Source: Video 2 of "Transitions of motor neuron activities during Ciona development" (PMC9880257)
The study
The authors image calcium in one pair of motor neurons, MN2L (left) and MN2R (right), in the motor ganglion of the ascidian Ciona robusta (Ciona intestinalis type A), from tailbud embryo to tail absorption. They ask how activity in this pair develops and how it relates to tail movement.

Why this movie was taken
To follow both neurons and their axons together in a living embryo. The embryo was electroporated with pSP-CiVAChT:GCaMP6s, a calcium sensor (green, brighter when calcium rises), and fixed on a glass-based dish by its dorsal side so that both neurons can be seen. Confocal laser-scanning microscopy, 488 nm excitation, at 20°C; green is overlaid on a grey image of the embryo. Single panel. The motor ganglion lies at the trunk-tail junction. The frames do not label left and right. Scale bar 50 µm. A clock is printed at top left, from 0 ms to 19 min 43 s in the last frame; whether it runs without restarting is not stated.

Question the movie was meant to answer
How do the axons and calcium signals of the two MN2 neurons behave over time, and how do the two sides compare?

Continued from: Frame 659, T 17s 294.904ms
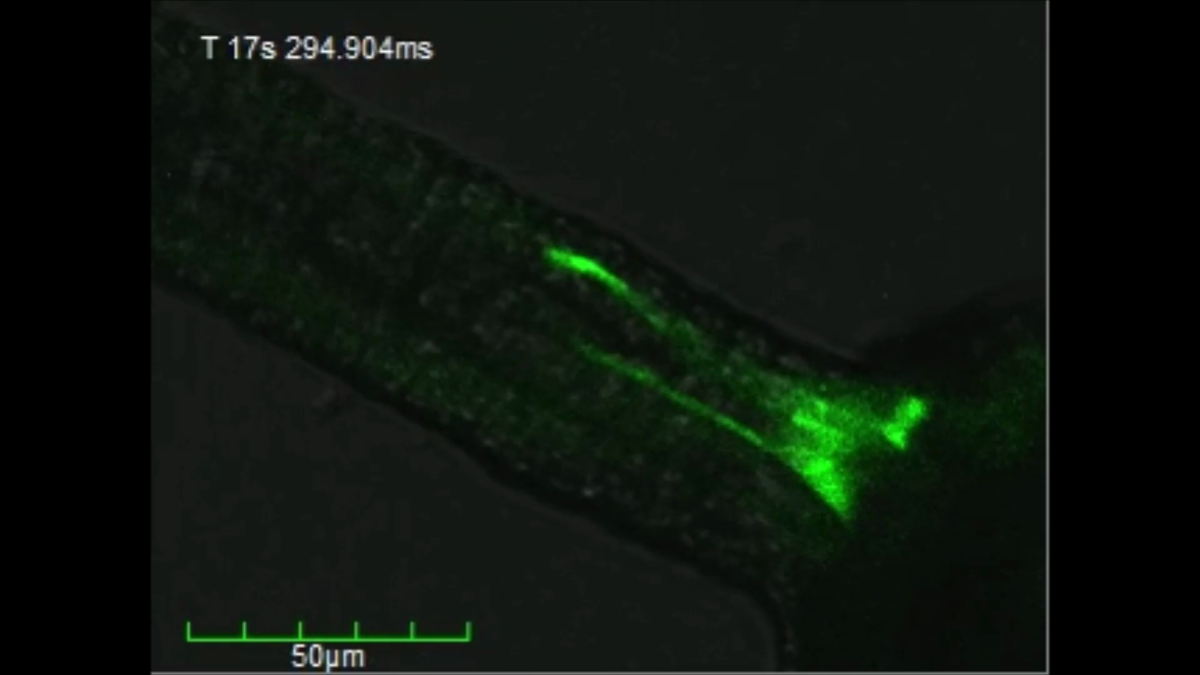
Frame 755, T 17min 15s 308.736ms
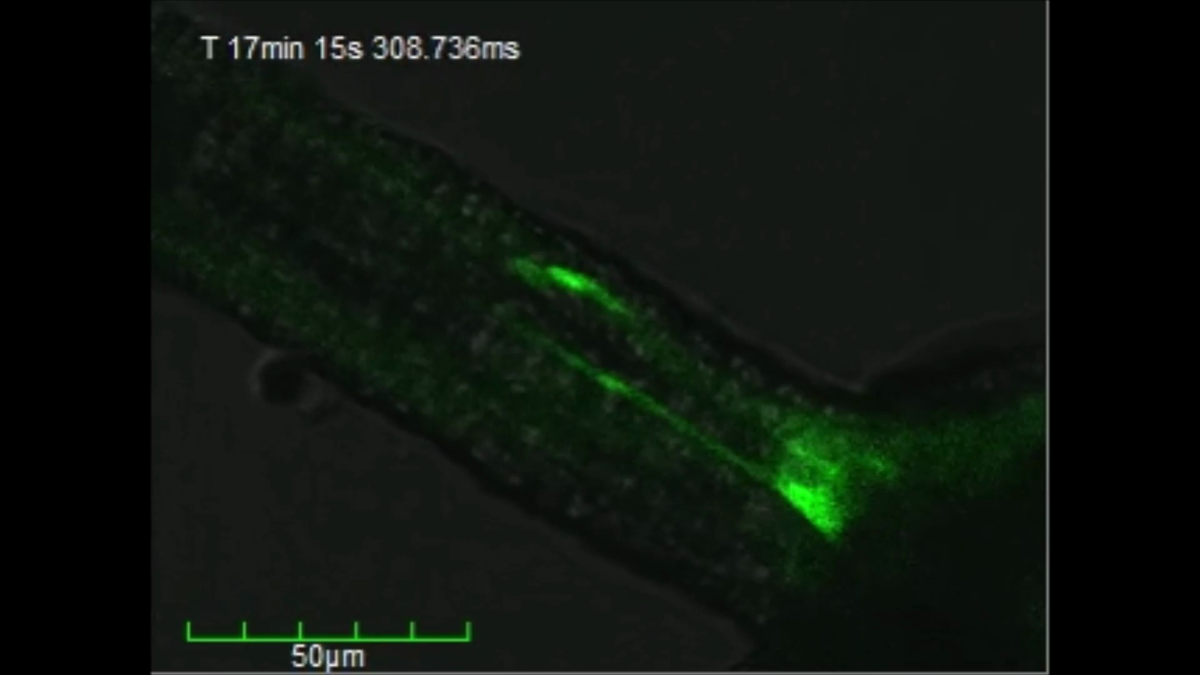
The embryo's tail now twitches visibly, and the dimmer neuron is active when it does. At 1 min 21 s, 4 min 53 s, 8 min 25 s and 13 min 1 s the proximal tail is displaced by roughly 1-2 µm, locally more, and is back by the next sample. Three times it bulges toward the slower side; at 8 min 25 s the dimmer neuron's axon is bent and the ganglion pulled about 2 µm tailward. The dimmer axon is brighter or traceable farther each time, with a cell-body rise clearest at 1 min 21 s and 8 min 25 s. It probably drives its muscle, though movement may also bring its axon into focus. The local bulges probably arise because scanning catches a brief twitch partway.

The slower side fires too, without moving the tail. At 6 min 17 s its growth cone brightens alone; by 7 min the whole axon and patch flare, recovering within 21 s. Calcium seems to rise at the growth cone some 40 s before the rest, perhaps through local channels.

Its tip gains about 3-4 µm, near 12 µm per hour and little of it in the first three minutes; with its patch shrinking trunkward it now reaches about 62 µm. The distal stretch again splits into a faint lead and a bright bead. The opposite axon can be followed to about 50 µm, probably through focus. The trunkward remnant and patch dim gradually.

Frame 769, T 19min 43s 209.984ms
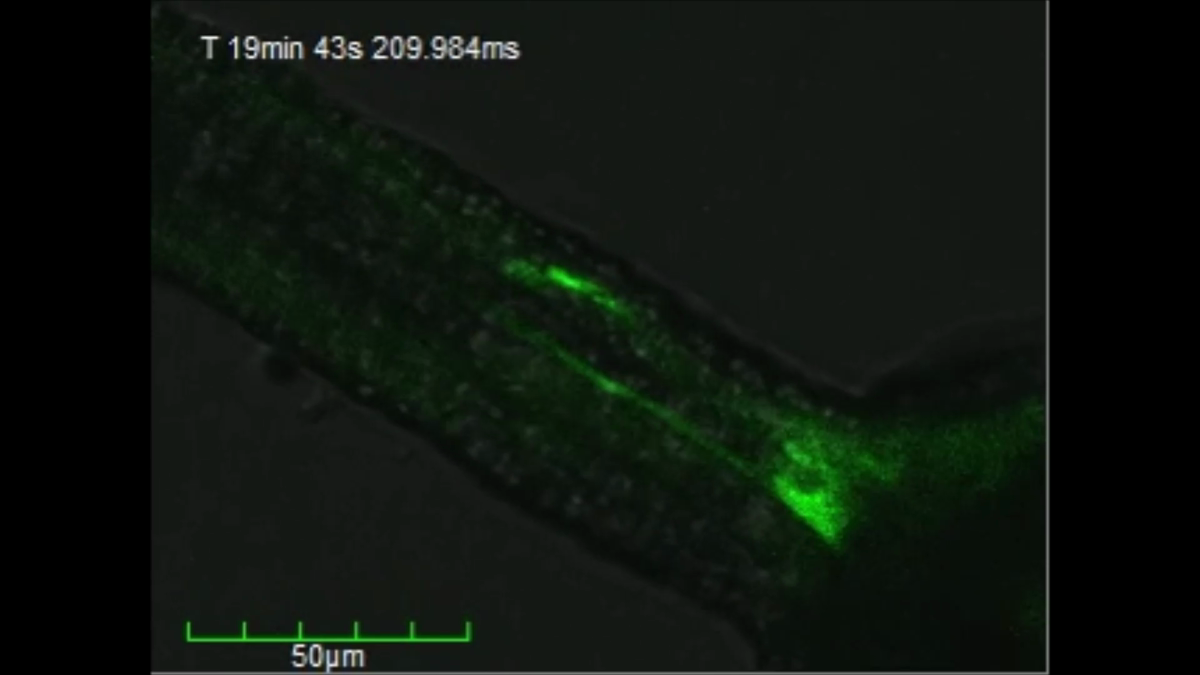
The motor pair ends the movie quiet at the sampled moments: neither side shows a whole-cell GCaMP6s flare, and no new twitch like the earlier four appears. The tail only shifts by about 0.5-1 µm for some 40 s or so around 18-19 min and returns, which could be drift or faint muscle tone. Each growth cone would be expected to advance only about 1 µm or less in 2.5 min, and the slower side's tip and bright bead barely move. The opposite axon is traceable a few micrometres farther, but it is so faint there that focus could explain the gain.

The opposite cell body gradually drops out of saturation, and a dark, rounded space about 5 µm wide becomes clearer between it and the midline-facing patch. This may be a nucleus coming into focus, since GCaMP6s is mainly cytosolic, or a gap between cells. The near shaft dims too, so a focal shift fits better than calcium recovery.

Overall, the movie shows two axons extending unequally and mostly separate, one-sided transients. Small tail movements come to accompany one neuron's flares, though causation is not tested. Synchrony and alternation remain unestablished.

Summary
Two cholinergic motor neurons (MN2 candidates), one on each side of the motor ganglion, send axons down the tail while both fire calcium transients every few minutes. GCaMP6s reports calcium entry, probably through voltage-gated channels. The clock restarts several times, so total duration is unknown.

In the first segment (59 min) the initially dimmer neuron shows about eleven flares and the labelled stretch opposite about eight clear ones; they overlap once, at 42 min 45 s. Most last under about 40 s and one-sided runs are common. Flares continue on both sides in later segments, for example opposite at 5 min 16 s, 19 min 24 s and 43 min 26 s of the third, and in the dimmer neuron at 21 min 32 s and 28 min 14 s.

The dimmer neuron's axon lengthens from about 20 to 70 µm by 44 min 29 s of the third segment, at about 25-40 µm per hour while advancing. The slower axon becomes clear only later, reaching about 62 µm by 17 min 15 s of the last segment. In the third segment the dimmer neuron's flares come with tiny tail shifts, and in the last the tail twitches visibly four times.

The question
The movie answers much of it. One axon leads at 50 min 52 s and at 44 min 29 s, and the other follows by 19 min 43 s in the last segment. Final lengths cannot be compared, because the leading axon drifts out of focus.

Each side fires mostly alone, with neither strict alternation (22 min 37 s to 33 min 33 s) nor regular synchrony. The joint brightening at 1 min 10 s is mainly a change in image brightness. Tail shifts accompany the dimmer neuron's flares (21 min 32 s to 38 min 29 s; largest at 28 min 14 s) but not its partner's (43 min 26 s). Samples about 21 s apart, saturation, overlapping labelled cells and unlabelled sides prevent exact rates, phases or left-right assignment.

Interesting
1. The neuron whose axon leads is also the one whose flares move the tail. Its longer axon may have formed working muscle contacts first; adult-like larval MN2 neurons each make over 200 muscle synapses (PMC5140270). I am fairly sure the shifts are real, less sure of the cause. Imaging muscle calcium with each neuron, or blocking acetylcholine receptors, would test it.

2. The dimmer neuron's flares reach its axon tip, and on the slower side the growth cone once brightened about 40 s before the whole cell (6 min 17 s to 7 min, last segment). Calcium could influence growth, yet growth did not speed up with flares. The spread is fairly certain; any effect is a guess. Silencing one neuron with a potassium channel while tracking both tips would test it.

3. A small process trunkward of the dimmer neuron flared with it repeatedly (10 min 14 s, 34 min 16 s, 46 min 38 s). It is probably part of the same cell, though an electrically coupled neighbour is possible. Single-cell labelling with a nuclear marker would separate these, and a gap-junction blocker would test coupling.

